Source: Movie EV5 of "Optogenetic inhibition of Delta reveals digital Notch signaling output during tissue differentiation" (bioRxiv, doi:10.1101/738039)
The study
The authors put a light-sensitive CRY2 tag into the endogenous Notch ligand Delta (opto-Delta) in Drosophila, so that blue light can be used to interfere with Notch signalling, and follow transcription of the Notch target gene sim in living embryos.

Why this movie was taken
It is one of a series with different signalling times before light. This Delta::CRY2 embryo was allowed 10 min of signalling from the onset of nuclear cycle 14, then photo-activated with 488 nm light. It carries MCP-GFP and a sim-MS2 reporter; MCP-GFP binds nascent sim-MS2 RNA, giving bright nuclear spots where sim is transcribed. Single grey channel; each frame is a maximum projection of 63 confocal slices (0.4 µm apart), every 30 s. Recording began when spots were visible and ran until onset of ventral furrow formation. The clock (apparently min:s) runs from 00:00 to 08:00, counted from the start of recording. Scale bar 10 µm.

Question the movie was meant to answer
After 10 min of signalling before light, how do the number, position and brightness of sim spots behave over time?

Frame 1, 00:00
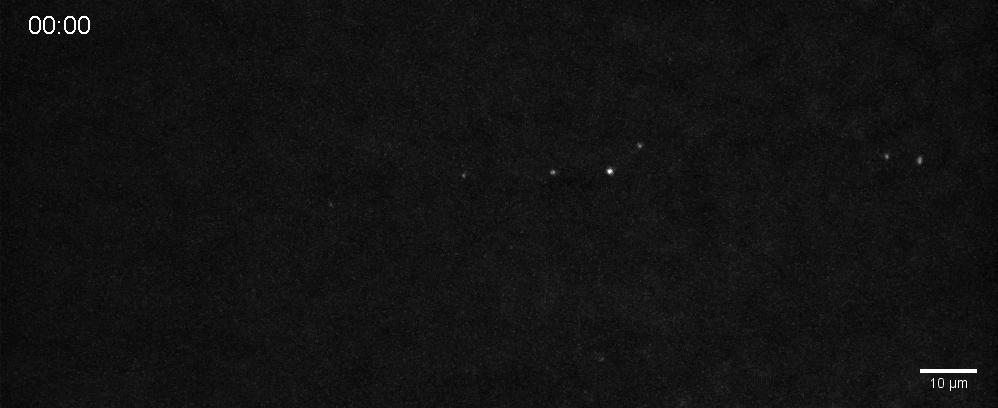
The tissue is the ventral epithelium of a Drosophila embryo in nuclear cycle 14, when the syncytial blastoderm is being partitioned into cells. From other work, Delta from the mesoderm activates Notch in a single row of neighbouring cells on each side, the mesectoderm. Cleaved Notch intracellular domain enters their nuclei and, with Su(H), switches Su(H) from repressing to activating sim, alongside Dorsal and Twist, while Snail keeps sim off in the mesoderm. Here Delta carries CRY2, which oligomerises in blue light and should impair signalling after its 10 min head start. The test is whether sim transcription needs continuing Delta input. Because 488 nm light also excites MCP-GFP, recording probably means exposure too. In an unperturbed Notch-responsive mesectoderm reporter, transcription starts only after roughly 20 min of quiet early in this cycle [PMC6706658], so light may have been on for some time before these first spots.

At the start, only a few nuclei are transcribing sim: about six or seven MCP-GFP spots lie along a loose, broken line, consistent with one mesectoderm row. Some are roughly a cell or two apart, but a gap of about 40 µm has none. One spot is much brighter than the rest, so nascent RNA load already differs between loci. The mesoderm is about 18 cells wide [PMC8896829], probably around 100 µm, so the opposite row should lie outside this roughly 70 µm field; a very faint spot about 30 µm away is too near to belong to it. Sparse spots could mean transcription is just beginning or that the Notch input was limited; one frame cannot separate these.

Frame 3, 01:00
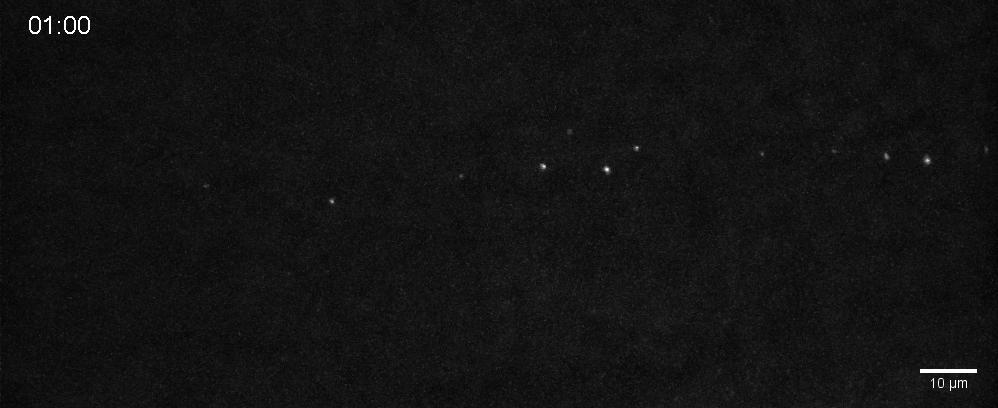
More mesectoderm nuclei are switching on sim, so activation is still spreading among cells rather than collapsing in the first minute of recording. All seven loci along the row remain active, and by 01:00 about five faint new ones join them, raising the summed MCP-GFP signal by about half. Two sit inside the former 40 µm gap, supporting the idea that the sparse start was partly transcription just beginning. One new spot lies about 6 µm to the side, roughly a cell width, so the row is not yet strictly single file.

Several early loci brighten, probably as more polymerases load onto the gene and each nascent RNA adds MCP-GFP; another stays weak, so nuclei differ in output as well as in start time. New starts under probable light exposure do not show that Delta is still signalling: Notch intracellular domain made earlier could drive them, and Delta inhibition may take time. The very faint spot well off the row did not persist, so it gives no evidence of transcription there.

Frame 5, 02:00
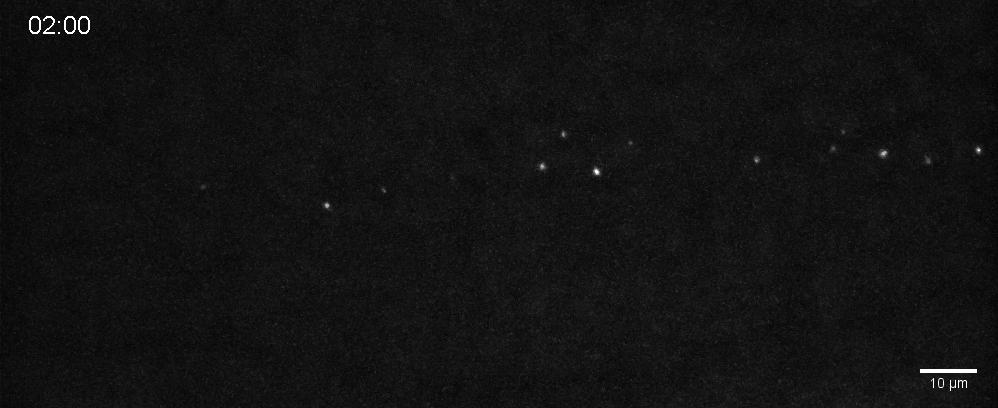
The mesectoderm is still raising its total sim output, by nearly half over this minute, but its loci behave independently: at least seven strengthen while three lose signal. All twelve earlier loci remain detectable, one only barely, and two weak ones join them, a slower rate of recruitment than in the first minute, so most of the rise comes from nuclei already active. One new spot is about 3.5 µm from an active neighbour, close enough to be a second allele in the same nucleus or a locus in the adjoining one.

The off-line locus more than doubles, so that nucleus is a genuine sim-expressing cell. Among the three that fade is one of the brightest, probably as initiation slows and finished RNAs leave. Because its neighbour about 8 µm away doubles meanwhile, bleaching or uniform loss of Notch input cannot explain this alone; bursting, or unequal reserves of Notch intracellular domain, might.

A stretch of about 22 µm remains silent.

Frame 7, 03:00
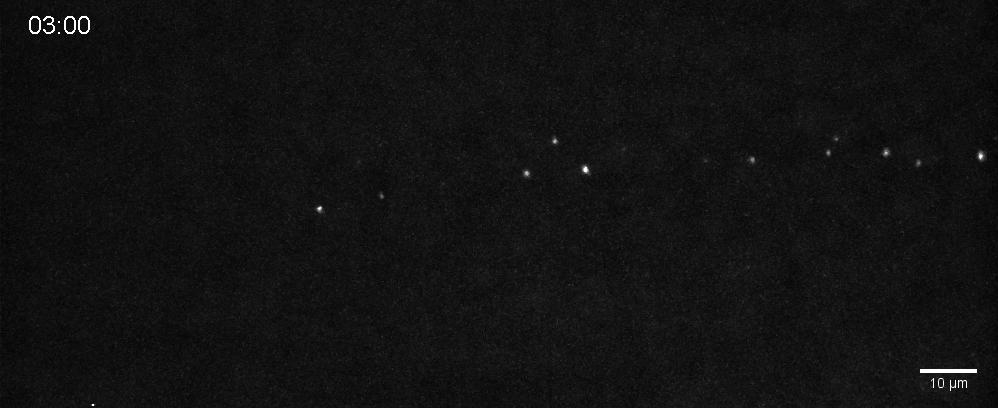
Mesectoderm recruitment has almost stalled: weakly transcribing nuclei now drop out about as fast as new ones start, while most strong loci hold. Of the fourteen earlier loci, one faint locus at the end of the row has gone after fading steadily, and two other weak ones are at the detection limit. The brightest locus persists and two other strong ones gain MCP-GFP signal, so they must still be initiating new RNAs; only one bright locus dims modestly. Loss from the weakest loci would fit nuclei with little Notch intracellular domain running out first, but ordinary bursting near threshold looks the same.

One faint locus now lights up inside the 22 µm silent stretch, so those cells are not all unable to respond. The close pair has moved to within about 3 µm, favouring two alleles in one nucleus. A lone bright point about 35 µm from the row, cut by the image border, is too isolated to call opposite-row transcription.

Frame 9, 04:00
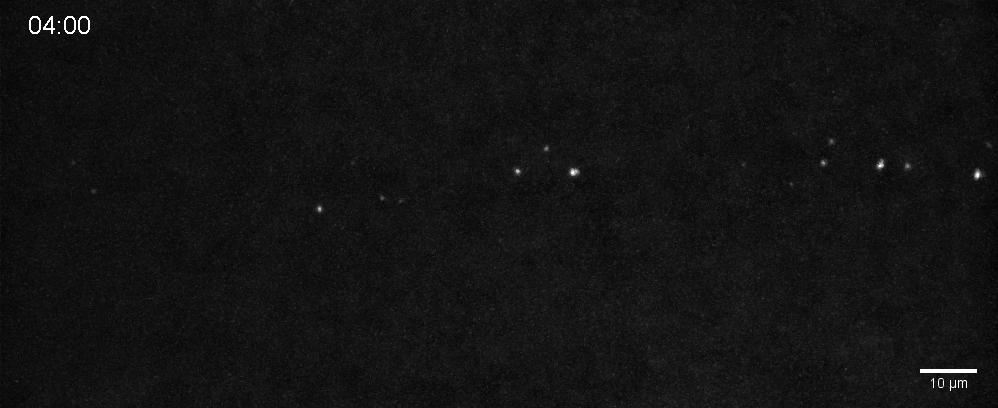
The strongest mesectoderm loci still transcribe sim robustly, while recruitment resumes weakly at the fringes, so output has not collapsed by four minutes: the summed MCP-GFP signal dips at 03:30, then recovers to slightly above its 03:00 level. Eleven of fourteen loci remain, the lost ones all weak, and up to six faint ones join them. Two of these lie about 40 µm beyond the row's present end; seen only now, they are tentative. Two neighbouring bright loci gain MCP-GFP signal or hold high, but a medium one loses about three quarters of its signal within 30 s and the off-line locus dims, so nuclei still fluctuate independently.

The brightest early locus resolves into two points about 1 µm apart at 03:30 and is still lobed at 04:00, when another bright one becomes lobed too. Neighbouring spots stay single, so these are probably replicated sister copies transcribing together, although nuclear motion during the z-stack could contribute.

The faint locus inside the silent stretch lasted only briefly, and the weak locus bordering it also fell silent, leaving about 30 µm empty, so it was weak evidence that those cells can sustain a response. The close pair has separated to about 4 µm, so alleles of one nucleus are no longer favoured over adjacent nuclei.

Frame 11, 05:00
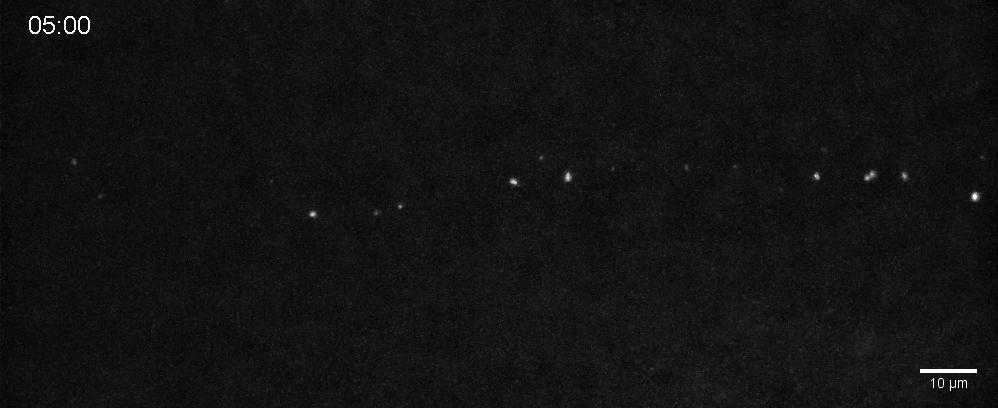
The mesectoderm is still sustaining sim transcription at five minutes, with weak starts continuing, so the 10 min of Notch input has not led to a general shut-off. All the strong loci persist, and about 19 spots are now discernible, several barely. Two faint loci fall in the 30 µm silent stretch. After allowing for tissue movement, one lies within about 0.5 µm of the brief spot of 03:00, and the other within about 2 µm of a weak locus last seen then. Both are therefore probably nuclei that responded, fell silent and restarted, the first more securely than the second, so these cells can respond. The two tentative loci beyond the row's end persist, one brightening, so they are real sim-active nuclei.

Two loci beside the main row fade while several in-row neighbours hold or strengthen. This could be refinement toward one cell row, but ordinary bursting is not excluded.

One strong locus stays split at 04:30 and 05:00, its points now about 1 µm apart, strengthening the case for transcribing sister copies over motion during the stack.

Most loci shift the same way across the row by unequal amounts, about 1–4 µm, suggesting tissue or nuclear movement; furrowing itself is not visible.

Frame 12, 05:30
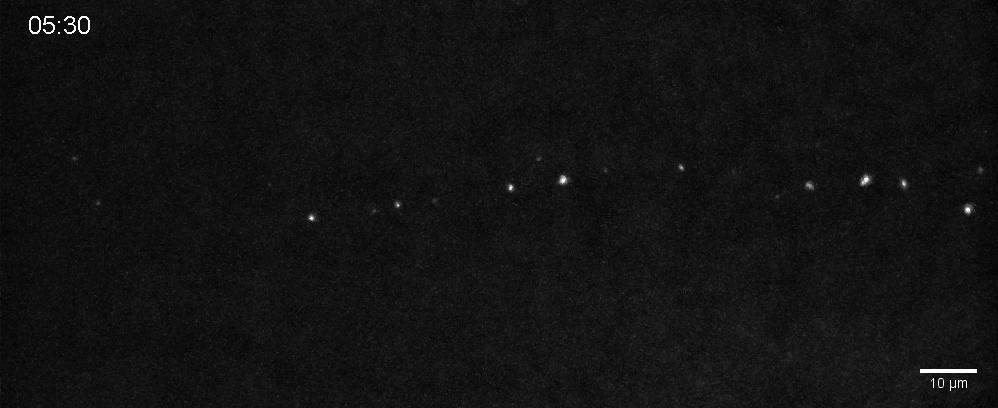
The mesectoderm is increasing its sim output even though the number of active loci holds at about 19: the summed MCP-GFP signal rises by about a fifth in 30 s, with all the strong loci still transcribing. The locus that restarted in the formerly silent stretch strengthens nearly threefold and its weak neighbour persists, so at least some of those cells respond well after a false start. Such restarts could draw on Notch intracellular domain made before light, or on residual Delta activity.

Changes remain local. One medium locus becomes diffuse, but its total signal is unchanged, so its nascent RNA has spread, perhaps over separating sister copies, rather than been lost; a neighbour about 10 µm away gains strongly. One off-row locus falls to the detection limit, while another, across the row from a bright end locus, strengthens. A faint spot also appears farther along the row, at the place of an early locus last seen at 03:00, so this too is probably a restart. Refinement to a single file is therefore still unproven.

The split locus stays elongated, but one part now outshines the other, suggesting that sister copies load polymerases unequally.

Nuclei continue moving across the row, by 2–3 µm at one end and little elsewhere, so the tissue is probably deforming locally, perhaps ahead of furrowing.

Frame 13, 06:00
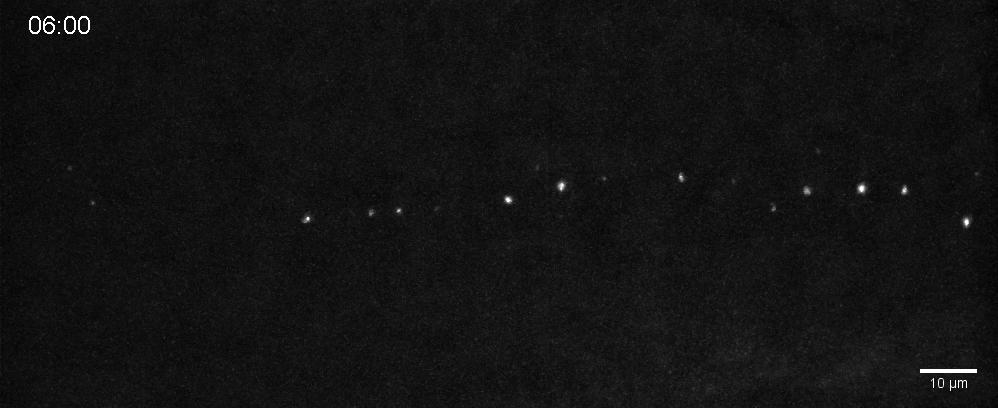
Most mesectoderm nuclei are not just sustaining sim transcription at six minutes but adding to it: about 19 loci remain detectable, with losses and gains in number cancelling, while the summed MCP-GFP signal rises by about a tenth. No strong locus loses more than about a tenth of its signal. Such persistence favours continued polymerase loading, but it cannot show whether residual Delta activity or Notch intracellular domain made before light supports it.

The locus that restarted in the formerly silent stretch brightens again, so its second response is sustained. Elsewhere, two weak loci more than double, an off-row one near the row's end loses over half its signal, and a faint spot seen near the row's sparse end at 05:30 is gone, all consistent with independent bursting. The off-row locus about 7 µm to the side, nearly lost at 05:30, is detectable again, which argues against steady refinement to single file.

The split locus now appears as one bright point. Sister copies could have come together or overlapped along the viewing axis, or one could have fallen silent; its total signal is maintained, which makes silencing of one copy less likely.

Many loci shift about 1–2 µm the same way across the row, now including its middle, so tissue movement is more widespread than at 05:30.

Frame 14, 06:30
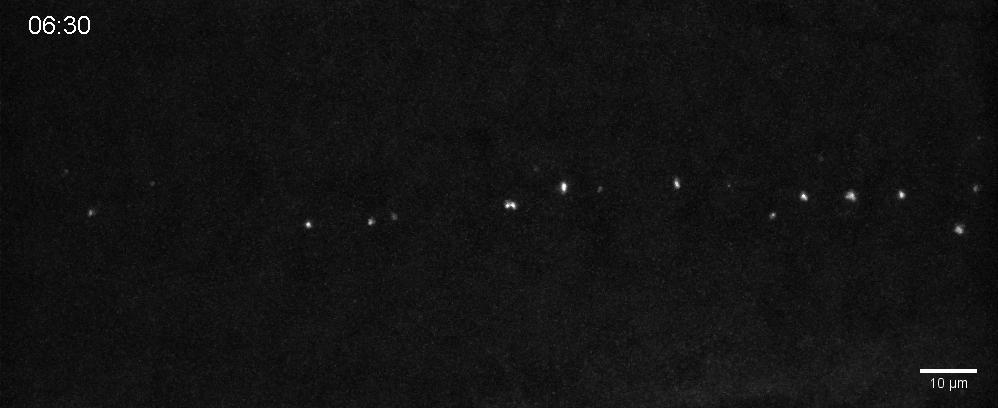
Mesectoderm nuclei are still holding sim transcription at six and a half minutes, with about 19 or 20 loci detectable and no general decline. One of the two loci beyond the row's old end gains MCP-GFP signal, and a faint start appears about 12 µm from it, in the nearly 40 µm of silent cells before the main row. Meanwhile one very faint spot disappears and a weak locus dims, so turnover remains local.

A strong mid-row locus now shows two points about 1 µm apart, probably transcribing sister copies. Two other strong loci become broader, one of them lobed, as their peaks dim. Part of that dimming may therefore be the same nascent RNA spread over separating copies or blurred by motion, rather than fewer polymerases. A neighbouring locus brightens, so a uniform loss of Notch input is again unlikely.

Most loci shift about 1–2 µm the same way across the row, continuing the tissue movement, although one strong mid-row locus barely moves.

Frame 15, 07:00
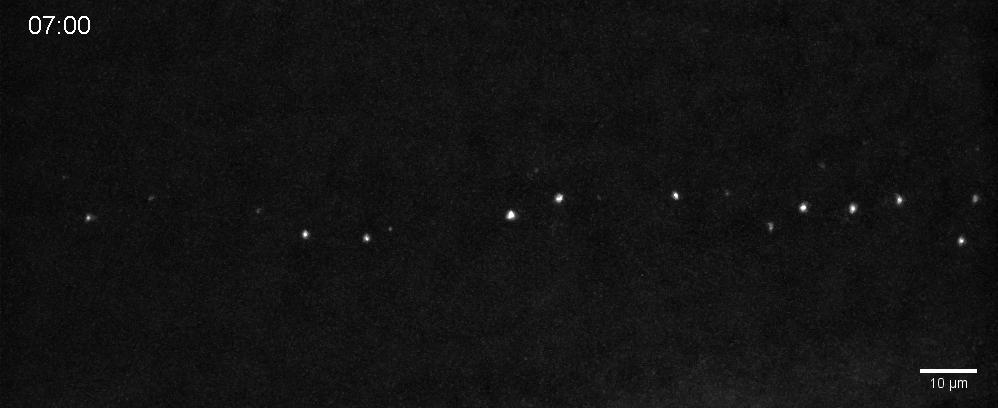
Mesectoderm nuclei are still strengthening sim transcription at seven minutes: 20 or slightly more loci are detectable, several barely, every strong one is active, and the summed MCP-GFP signal rises by nearly a fifth in 30 s. Since the number of loci hardly changes, most of this gain comes from brighter loci. Recruitment continues weakly: a faint locus appears about 9 µm beyond the end of the main row, near a very faint spot of 05:30 and so perhaps the same nucleus, and the start seen at 06:30 in the same silent stretch persists. Those cells therefore probably respond late or infrequently. Two weak in-row loci fade, one almost to background, while their strong neighbours persist, again favouring local bursting near threshold over uniform loss of Notch input.

The split mid-row locus is again one bright spot. The two loci that broadened at 06:30 are compact, and their peaks hold or brighten although each total falls by about a tenth. Their peak changes therefore reflected spread nascent RNA, probably on sister copies moving apart and together, over a slower real decline in those two.

Nearly the whole row shifts about 1–3 µm the same way, now including the strong mid-row locus that had barely moved. The tissue is moving more coherently, plausibly ahead of furrowing, but no furrow is visible.

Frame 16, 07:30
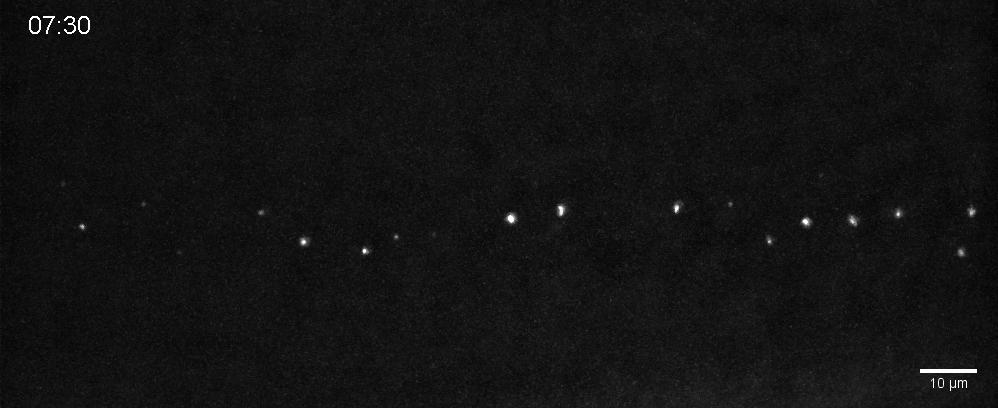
Mesectoderm nuclei are sustaining sim transcription at seven and a half minutes, with about 20 loci detectable, every strong one still active and summed signal still edging up. The late-responding stretch beyond the main row keeps filling weakly: both recent starts there persist, the one nearest the row strengthens, and a faint third spot appears. A very faint spot also returns in the gap beside the brightest locus, where the tissue carrying the early locus that restarted at 05:30 now lies. That nucleus is therefore probably firing intermittently, a third time in this recording, with low output.

Several barely visible spots disappear, most of them on one side of the row. This weakly favours refinement, but another off-row spot persists there, so dropout near threshold remains likely.

At one end of the row, a locus brightens while its neighbour about 7 µm away dims and broadens, again pointing to independent bursting. Two other strong loci become elongated or lobed, probably from separating sister copies or motion.

Most nuclei shift another 1–2.5 µm the same way, but the brightest moves only about 0.5 µm, so deformation remains uneven.

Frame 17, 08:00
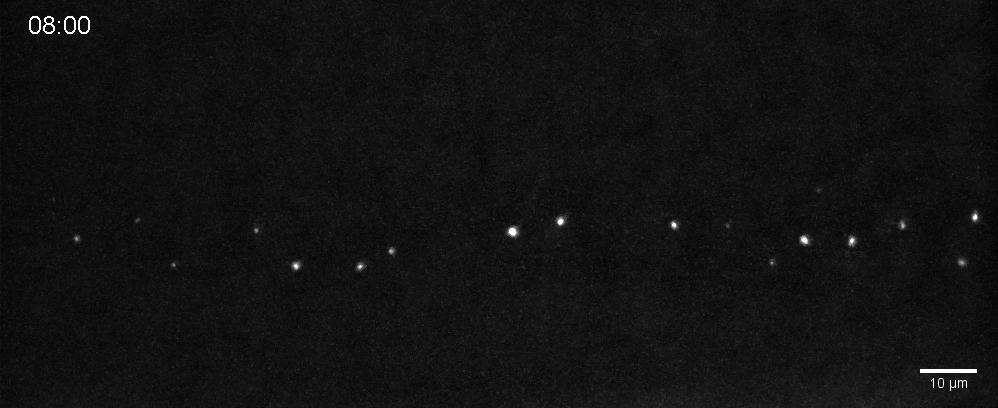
Most mesectoderm nuclei are still transcribing sim at eight minutes: about 19 loci remain detectable, every strong one persists, and the summed MCP-GFP signal is the highest yet. The intermittent locus beside the brightest one is lost again, so its bursts are short. Two elongated strong loci become compact with bright peaks, as sister copies overlapping or realigning would produce. Two weak loci between strong neighbours dim, while elsewhere a weak in-row locus and one late starter strengthen, so output still varies nucleus by nucleus.

Essentially all loci shift the same way, mostly by 2–4 µm, now including the brightest; movement has quickened, plausibly as furrowing begins.

Over the recording, active loci rose from six or seven to about 20 by 05:00–07:30, and summed signal rose about sixfold, doubling after 05:00 as established loci brightened. Ten minutes of Notch input was therefore compatible with rising sim transcription through these eight minutes. Two gaps of about 20 µm are silent at 08:00, but both held loci that transcribed earlier. Without a dark control, residual Delta signalling and lasting Notch intracellular domain cannot be separated, and eight minutes may be too short to see a later shut-off.

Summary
Mesoderm Delta activates Notch in neighbouring mesectoderm cells, whose released Notch intracellular domain works with Su(H), Dorsal and Twist to drive sim. Here Delta had about 10 min to signal before light was used to impair it. MCP-GFP bound to nascent RNA shows each locus's transcription.

At 00:00 about seven loci along one row were transcribing sim. Recruitment was fastest in the first minute, reaching about twelve loci by 01:00 and fourteen by 02:00, dipped to about eleven by 03:30, then resumed weakly. From 05:00 the number held at 19–21, yet summed MCP-GFP signal almost doubled by 08:00, so later output grew mainly through brighter loci. Strong loci stayed on, while weak ones came and went and neighbours often changed in opposite directions, as independent bursting would produce. From about 04:00 the row moved across the tissue, about 1 µm per 30 s at first and 2.6 µm in the last interval, plausibly ahead of furrowing, though no furrow is visible. Only one row is seen, as expected: the mesoderm is about 18 cells wide [PMC8896829], so the other row should lie outside the field.

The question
The movie answers the descriptive question clearly: after 10 min of signalling, sim spots rose from about seven to about 19 and persisted to 08:00 (compare 00:00, 03:00, 05:30 and 08:00). Most lie in one loose, gapped row, with a few off-line spots. Summed brightness rose about sixfold, a lower limit because the brightest spots are clipped, with no general decline.

It answers only partly whether sim needs continuing Delta input. Early input may have sufficed, but residual Delta activity or lasting Notch intracellular domain could sustain transcription. In embryos lacking zygotic Delta, a few scattered mesectoderm cells start a Notch-responsive reporter and stop within 20 min [PMC6706658], so eight minutes of persistence cannot show that the input was enough. One embryo, without an identified unperturbed control, cannot separate these or show whether the gaps are abnormal.

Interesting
1. Weak loci switch off and on again. One was active from 00:00 to 03:00, then at 05:30–06:00 and 07:30; another flashed at 03:00, returned at 05:00 and became one of the strongest. The gaps at 08:00 both held earlier loci. Unperturbed sim reporters fluctuate but stay on [PMC6706658], so Notch input here may hover near threshold. Moderately sure of the restarts, which rely on tissue position; the cause is open. Test: track nuclei with a histone marker while varying pulse length and Notch dose.

2. Single loci briefly become doublets about 1 µm apart (03:30, 05:00, 06:30), then merge. These are probably replicated sister copies transcribing together, sometimes unequally. Moderately sure; motion during the stack could mimic them. Test: label the locus DNA with ParB and image faster.

3. One end of the row starts later and more weakly: it had one transient locus from 01:00 to 02:30, none at 03:00, but about five by 08:00. Delta signalling or sim competence may vary along the body axis. Low confidence, since tissue curvature or movement could hide spots. Test: compare many embryos of known orientation, with and without light.

